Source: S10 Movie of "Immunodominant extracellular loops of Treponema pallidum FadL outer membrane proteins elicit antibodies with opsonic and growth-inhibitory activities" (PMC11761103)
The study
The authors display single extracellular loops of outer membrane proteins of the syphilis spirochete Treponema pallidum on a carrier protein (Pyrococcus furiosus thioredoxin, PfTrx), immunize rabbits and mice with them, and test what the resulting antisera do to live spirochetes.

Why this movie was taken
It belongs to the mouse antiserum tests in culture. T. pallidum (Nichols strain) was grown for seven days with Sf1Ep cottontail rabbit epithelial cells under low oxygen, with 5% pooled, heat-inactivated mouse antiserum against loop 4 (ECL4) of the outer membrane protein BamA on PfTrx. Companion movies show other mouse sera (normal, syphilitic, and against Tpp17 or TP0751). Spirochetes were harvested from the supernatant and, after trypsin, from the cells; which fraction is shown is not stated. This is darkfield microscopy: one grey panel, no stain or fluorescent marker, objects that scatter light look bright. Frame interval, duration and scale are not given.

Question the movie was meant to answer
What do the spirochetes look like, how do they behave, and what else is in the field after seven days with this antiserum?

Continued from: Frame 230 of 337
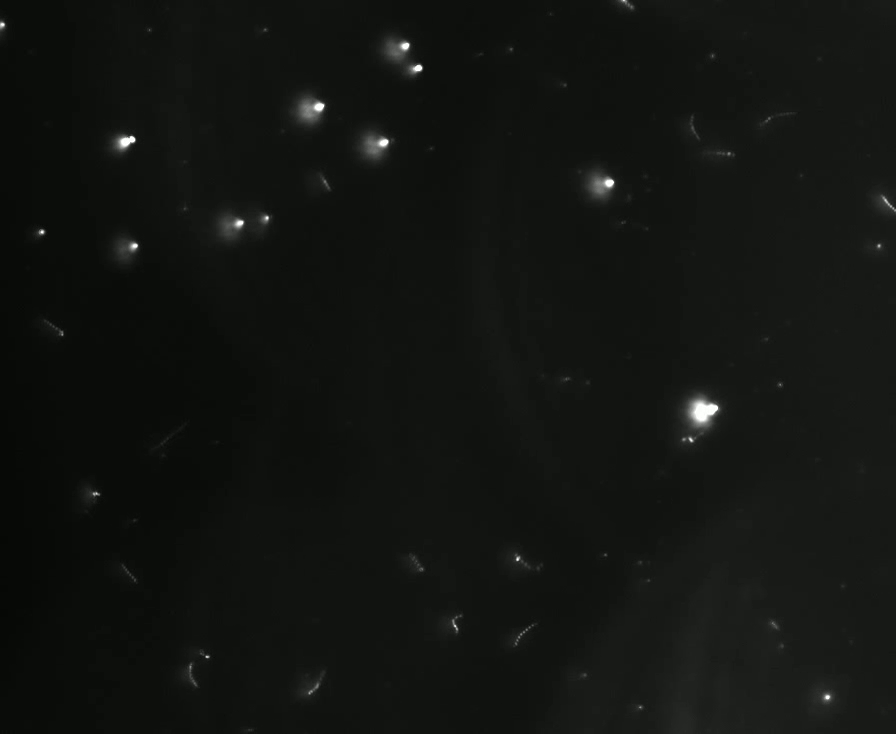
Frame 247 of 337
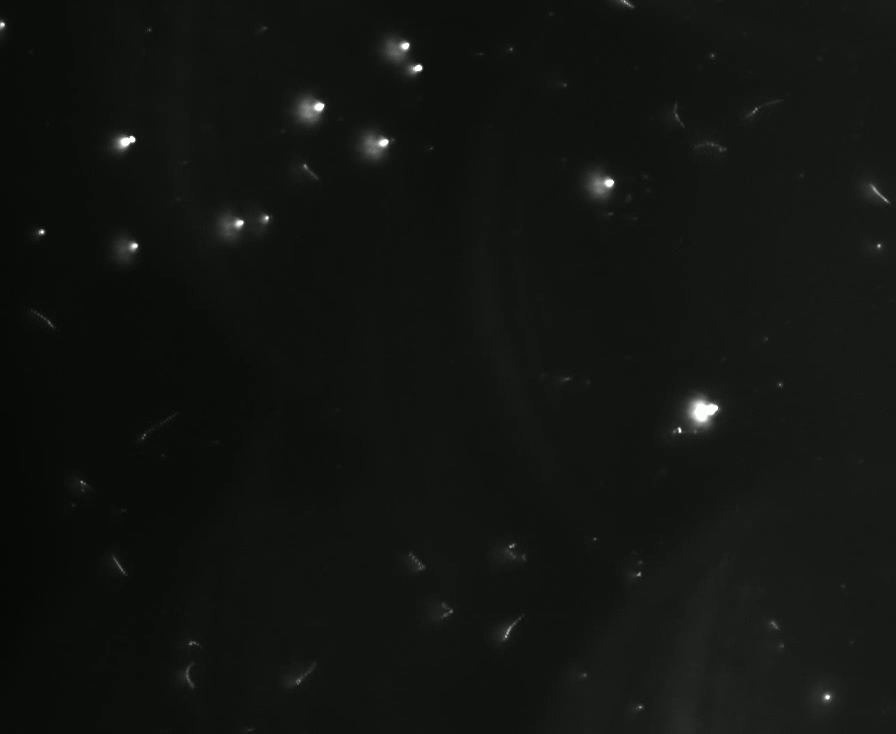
The spirochetes keep flexing as they drift, and the two cells that formed the pair at upper right move farther apart. The lower one curves from a nearly straight rod into a beaded arc and lags, while the upper one moves on with the drift, keeping its shallow bow, and the gap grows from over three to about six coil spacings. That makes a lasting division link or stable antibody cross-link unlikely; overlap or brief contact fits better.

At lower centre, the zigzag cell opens into a beaded rod, shortens with one bright end, lengthens again, then hooks and folds into a small V. Its neighbour alternates between arc and straight in the same drift, so local flow alone is a poor explanation; rotating periplasmic flagella probably bend both, with rolling contributing. The arched cell above folds more compactly.

The lower-left bowed cell stays fixed as a compact neighbour is carried past it, so it is probably held at the glass. The nearly straight rod nearby bends little, yet its beads keep moving toward the same end, now more slowly. No cell visibly lyses.

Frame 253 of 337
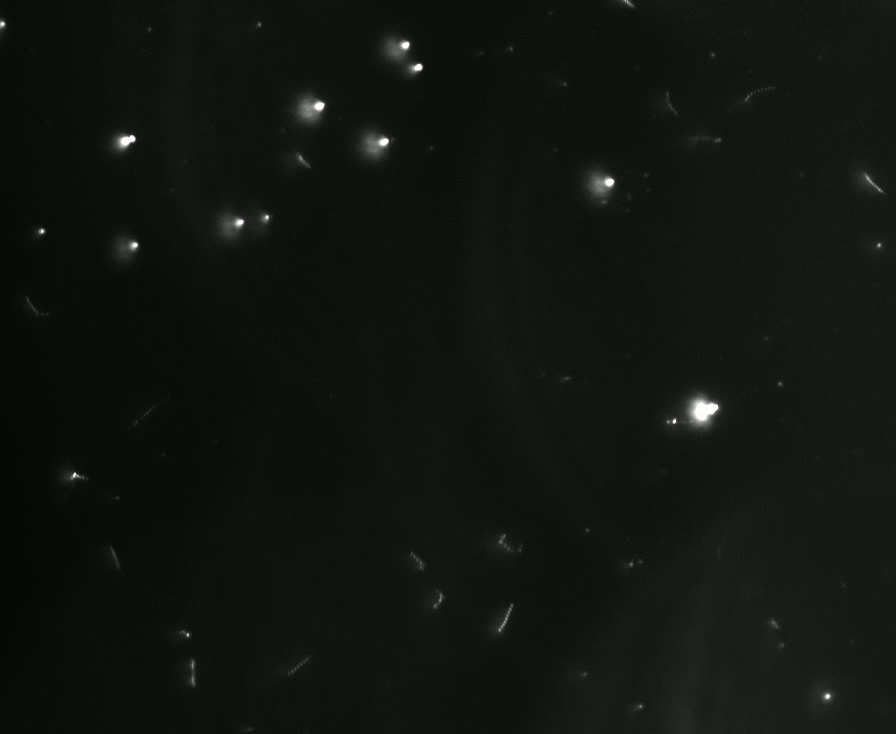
The spirochetes keep reshaping over this short interval, each in its own way, as the same drift carries them. At lower centre, the folded cell opens from a tight V into a rounded hook, while its neighbour straightens from an arc into an evenly beaded rod. At far left, a beaded arc straightens, then turns one end into a foot bent the opposite way. Periplasmic flagella probably drive these bends, though a curved cell rolling over could also reverse its apparent curve.

The fixed lower-left cell goes from a C to an upright rod in place, a cycle seen before and still ambiguous. The nearby rod with travelling beads now also bows slightly, so spinning and bending occur in one cell.

The former pair keeps its gap while the lower cell flattens from an arc into a rod with a bright end, supporting separation rather than a stable antibody cross-link. The centre-bottom cell stays anchored, and no cell visibly lyses.

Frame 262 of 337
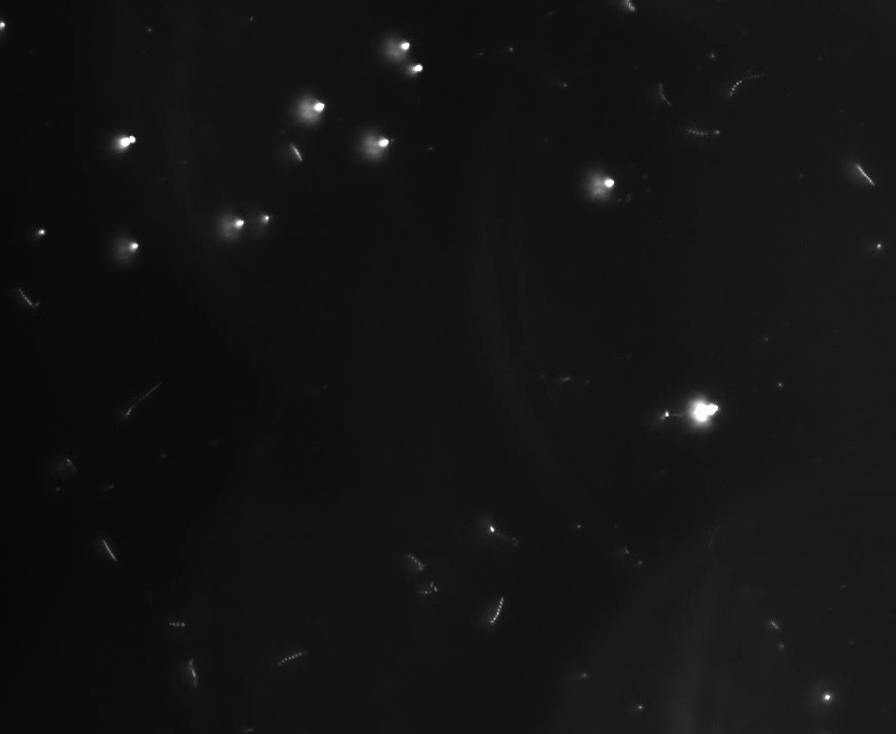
The spirochetes go on bending while they drift, and the folded cell at lower centre is again quickest. Its rounded hook collapses to a compact form with a bright spot, then reopens as a small beaded peak, probably by periplasmic flagella, with rolling contributing. The cell above it draws its zigzag into one bright end with a faint beaded tail, as expected if that end tilts steeply. At upper right, the long beaded lone cell straightens, then curves sharply, while the former pair stay apart: the lower one bows gently and the short upper one keeps its shallow curve.

At lower left, the rod with travelling beads forms a shallow beaded arc. The compact zigzag cell at left dims abruptly at the end, more likely by leaving focus than by lysis, though one fading cannot settle it.

A beaded filament with a bright leading end now shows beside the largest bright body. It is the cell that has been folding just below that body, emerging on the far side as the drift carries it past, so it need not be attached: its bright end moves on with the flow. The centre-bottom cell stays anchored.

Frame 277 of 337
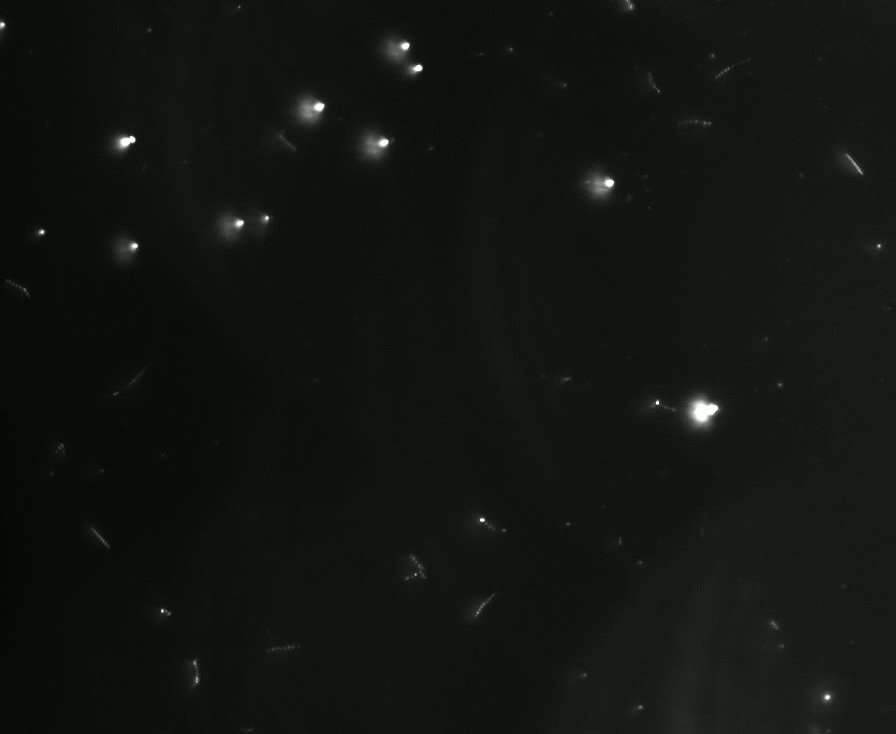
The drift now brings two spirochetes together. At lower centre, the folded cell is carried up to the anchored coiled cell, and their outlines meet by the end. This is overlap or a fresh contact, too brief to call adhesion or antibody agglutination. The folded cell that has been passing the largest bright body moves off with the drift, opening a gap behind its beaded tail, so it has not stuck to that body.

Bending continues in free cells. The beaded rod at lower centre shortens with a bright end, lengthens into an arc, then partly straightens; at far left a cell's bent foot merges into a smooth arc. Periplasmic flagella probably contribute, with tilt and rolling. The fixed lower-left cell bows into a bracket in place.

A faint, compact beaded form persists where the dimmed left cell should have drifted, favouring defocus over lysis.

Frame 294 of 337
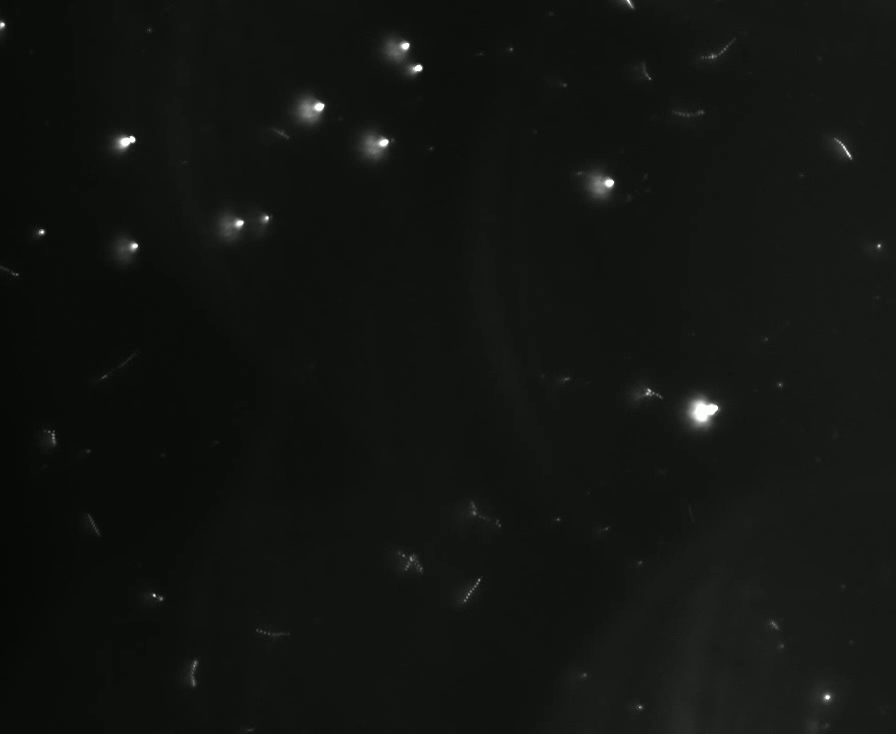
The dimmed spirochete at left has come back, as my defocus reading predicted and lysis would not: its compact form brightens sharply, dims, then shows clear beads again as it drifts. Bright ends elsewhere also look increasingly like tilted coils. At lower centre, the cell with one bright end opens that spot into a short beaded arm, forming a bent body with no knob left, which argues against an outer membrane bleb there.

Periplasmic flagella probably keep bending free cells, with rolling contributing. Near the right margin a straight cell bows, and at upper right the long lone cell passes through an S into a hook. The former pair stays apart as its lower cell reverses its arc.

The two cells that met at lower centre now overlap as an X of beaded arms, perhaps one sliding across the anchored cell; crossing at different depths would look the same, so adhesion remains unproven. The folded cell beyond the largest bright body drifts farther away, still folding.

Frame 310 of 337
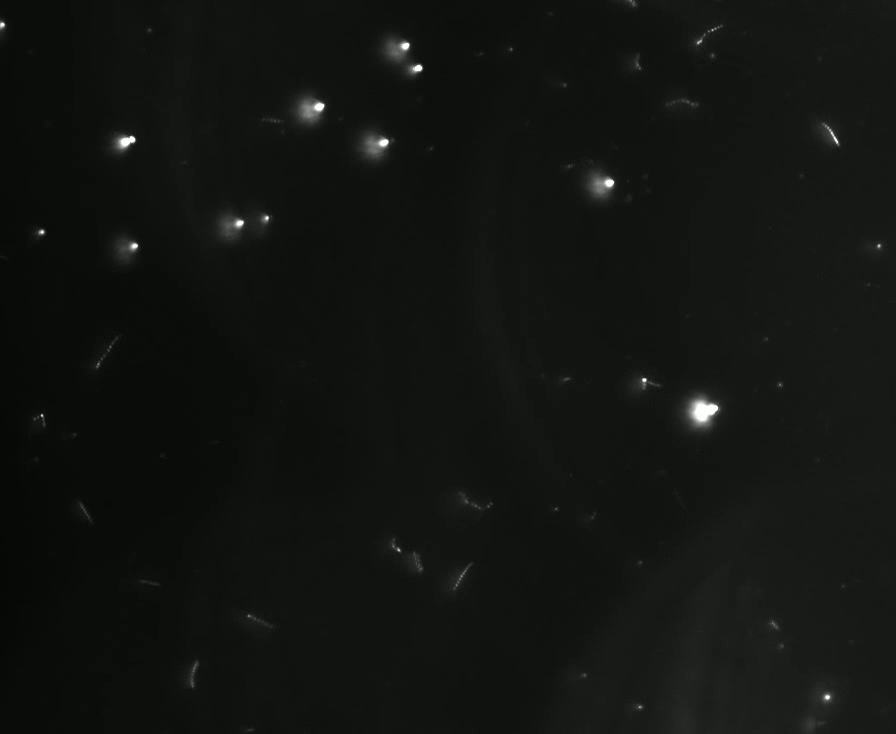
The two spirochetes crossed at lower centre come apart, so their contact was brief. The drifting cell clears the X and moves on with a bright, bent end, while the anchored cell stays put and keeps its beaded coils. Crossing at different depths or a weak touch fits this better than stable antibody cross-linking, as it did for the earlier pair.

Free cells keep reshaping, probably through periplasmic flagella with rolling contributing. The folded cell near the largest bright body opens from a peak to nearly straight, then quickly gains a bright spot at one end. At upper right the former pair's lower cell passes through straight and reverses its arc, which a half-roll would also produce, and the long lone cell above it unfolds from a hook into a shallow S. The pair's short upper cell, now well apart, looks foreshortened.

At lower left, a compact cell with two bright spots opens into a faint rod, more evidence that such spots are tilted coils and not blebs. The cell near the right margin barely changes shape, and no cell visibly lyses.

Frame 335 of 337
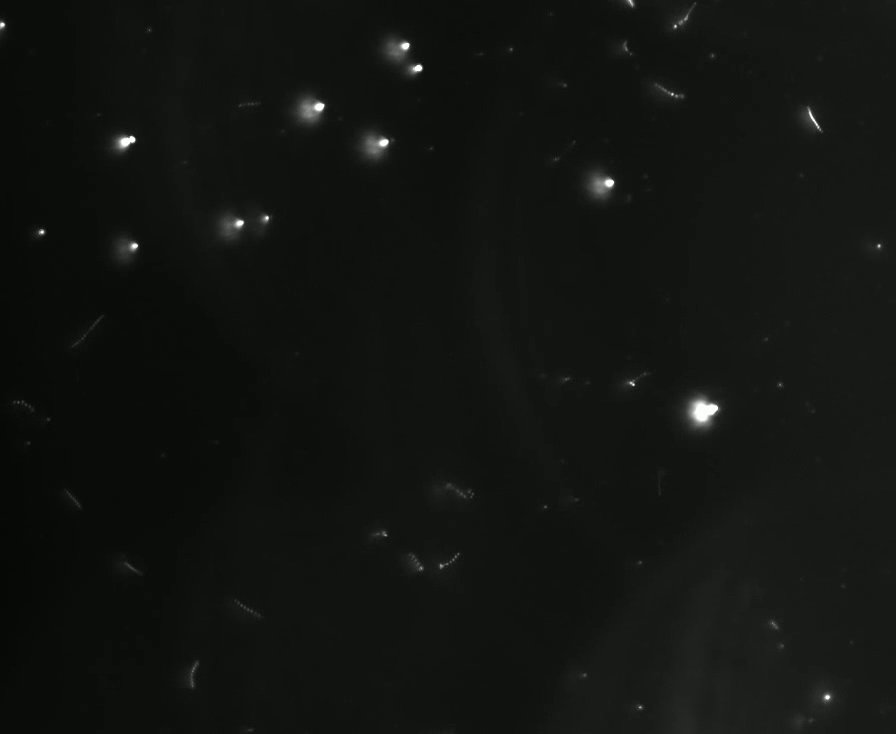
The spirochetes are still changing shape as the recording ends. The folded cell near the largest bright body is quickest: it closes into a narrow inverted V, opens into an L that lasts most of the interval, then extends into a rod with a bright end. Periplasmic flagella probably drive this, with rolling contributing. The cell near the right margin and the former pair's lower cell each straighten and reverse their arcs, which a half-roll would also produce. At far left, a compact cell with bright spots opens into a beaded arc, again favouring tilted coils over blebs. The beads of the lower-left rod still run toward the same end as at the start, so that cell is still spinning.

The cell that crossed the anchored one drifts farther away while another approaches it, so brief encounters fit drift better than agglutination.

After seven days with anti-ECL4, then, many cells remain coiled and some are very probably motile, with no lysis or stable clumping seen. Darkfield cannot exclude subtle outer membrane damage or slowed growth, and without the companion sera this field cannot show how much the antibody did.

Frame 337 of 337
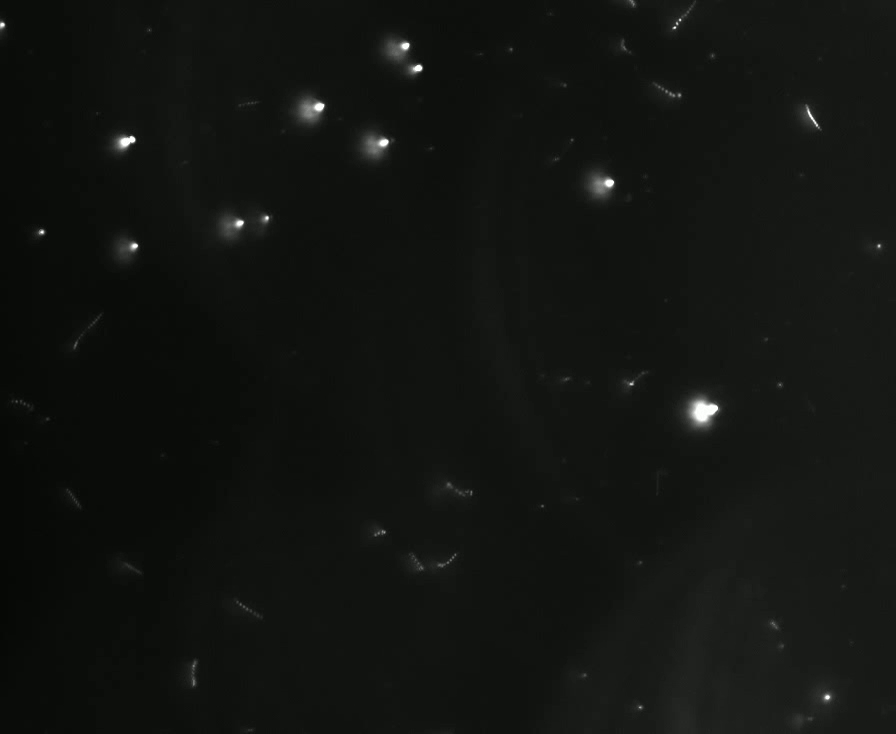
The spirochetes change little over these last two frames, and what they do continues the earlier pattern of small bends and rolls in a shared drift. At left, a nearly straight rod takes on a shallow S as its lower end turns and brightens. The lagging lower-left cell straightens slightly almost in place. Flagella in the periplasm could drive both, but steps this small fit rolling or tilting equally well. The folded cell near the largest bright body keeps its rod, while its bright end dims and the short bend beside it becomes clearer, again more like tilted coils than an outer membrane bleb.

Drift narrows the gap between the anchored cell and its approaching neighbour, but the movie ends before any contact could be judged. No cell visibly lyses, so the closing assessment stands: coiled, probably motile cells persist with anti-ECL4, and the size of any antibody effect needs the companion sera and counts.

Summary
*Treponema pallidum* is a thin helical cell with flagella in the periplasm, beneath a fragile outer membrane that displays few proteins. Flagellar rotation spins and bends the body but gives little headway in thin fluid. In other work, rabbit anti-ECL4 serum without active complement cut growth and let dye through the outer membrane, perhaps by blocking BamA (PMC11708019).

No frame interval is given, so times are frame numbers. Throughout frames 1–337, spirochetes and non-helical particles shared one drift, and no cell clearly swam through it. Many kept regular coils while changing shape cell by cell: a rod became an S and then an angle by frame 86, and another cell went from sharp fold to rod, J and shallow S (196–212). In a straight lower-left rod the beads ran toward one end all through, about 18 coil spacings by frame 128–149, and kept that sense after the rod turned (149–168). A longer cell's beads ran the opposite way. One pair met by 128, slid along each other, and was apart from about 184. A drifting cell crossed an anchored one at 294 and cleared it by 310. A cell that faded after 259 was bright again by about 283. No cell visibly lysed.

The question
Largely answered for appearance and behaviour, not for antibody effect. After seven days with anti-ECL4, spirochetes are mostly separate, many are visibly coiled (frames 1, 128, 262, 337), and at least a few probably spin by their own flagella, because their beads travel one way, in opposite senses in similarly oriented cells. Shape change alone is weaker evidence, since stiff bent cells can roll. Bright ends mostly look like tilted coils rather than outer membrane blebs (294, 310, 337). Contacts were brief, with no stable clumping. The field also holds small drifting particles and very bright fixed bodies, probably debris or aggregates; similar fixed bodies, held cells and one-way bead travel occur in the normal-mouse-serum movie. By eye, this field resembles that one and anti-Tpp17, and differs from the mouse syphilitic and rabbit anti-ECL4 fields, which show few spirochetes among many particles. One field each is not a count, and darkfield shows neither membrane integrity nor viability, so growth inhibition cannot be judged here.

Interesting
1. Two spirochetes stay in place. The centre-bottom cell keeps one end nearly fixed while its body turns from level (frame 1) toward upright (212), yet its beads never advance, so it may be jammed, unpowered or dead. The lower-left cell alternates between rod and C in place (1, 128, 212, 337), with no steady bead travel. I am fairly sure both are held, but not how. Test with coated and passivated glass, gentle flow and polar markers.

2. Rotation and bending are separable. The rod that bends least has the steadiest bead travel, while the arch-shaped cell leaves its arch for an S and returns to it (139–178), as a stiff cell rolling would. Spin may therefore report motility better than outline. Confidence is moderate, because shear could add some roll. Test with known frame rate, still fluid, three-dimensional tracking, viability dye and matched sera.

3. Touching or crossing cells come apart despite bivalent antibody. ECL4 may be too sparse for cross-linking, or the cells may pass at different depths. Confidence is low. Test by labelling bound IgG and scoring contacts across antibody doses.

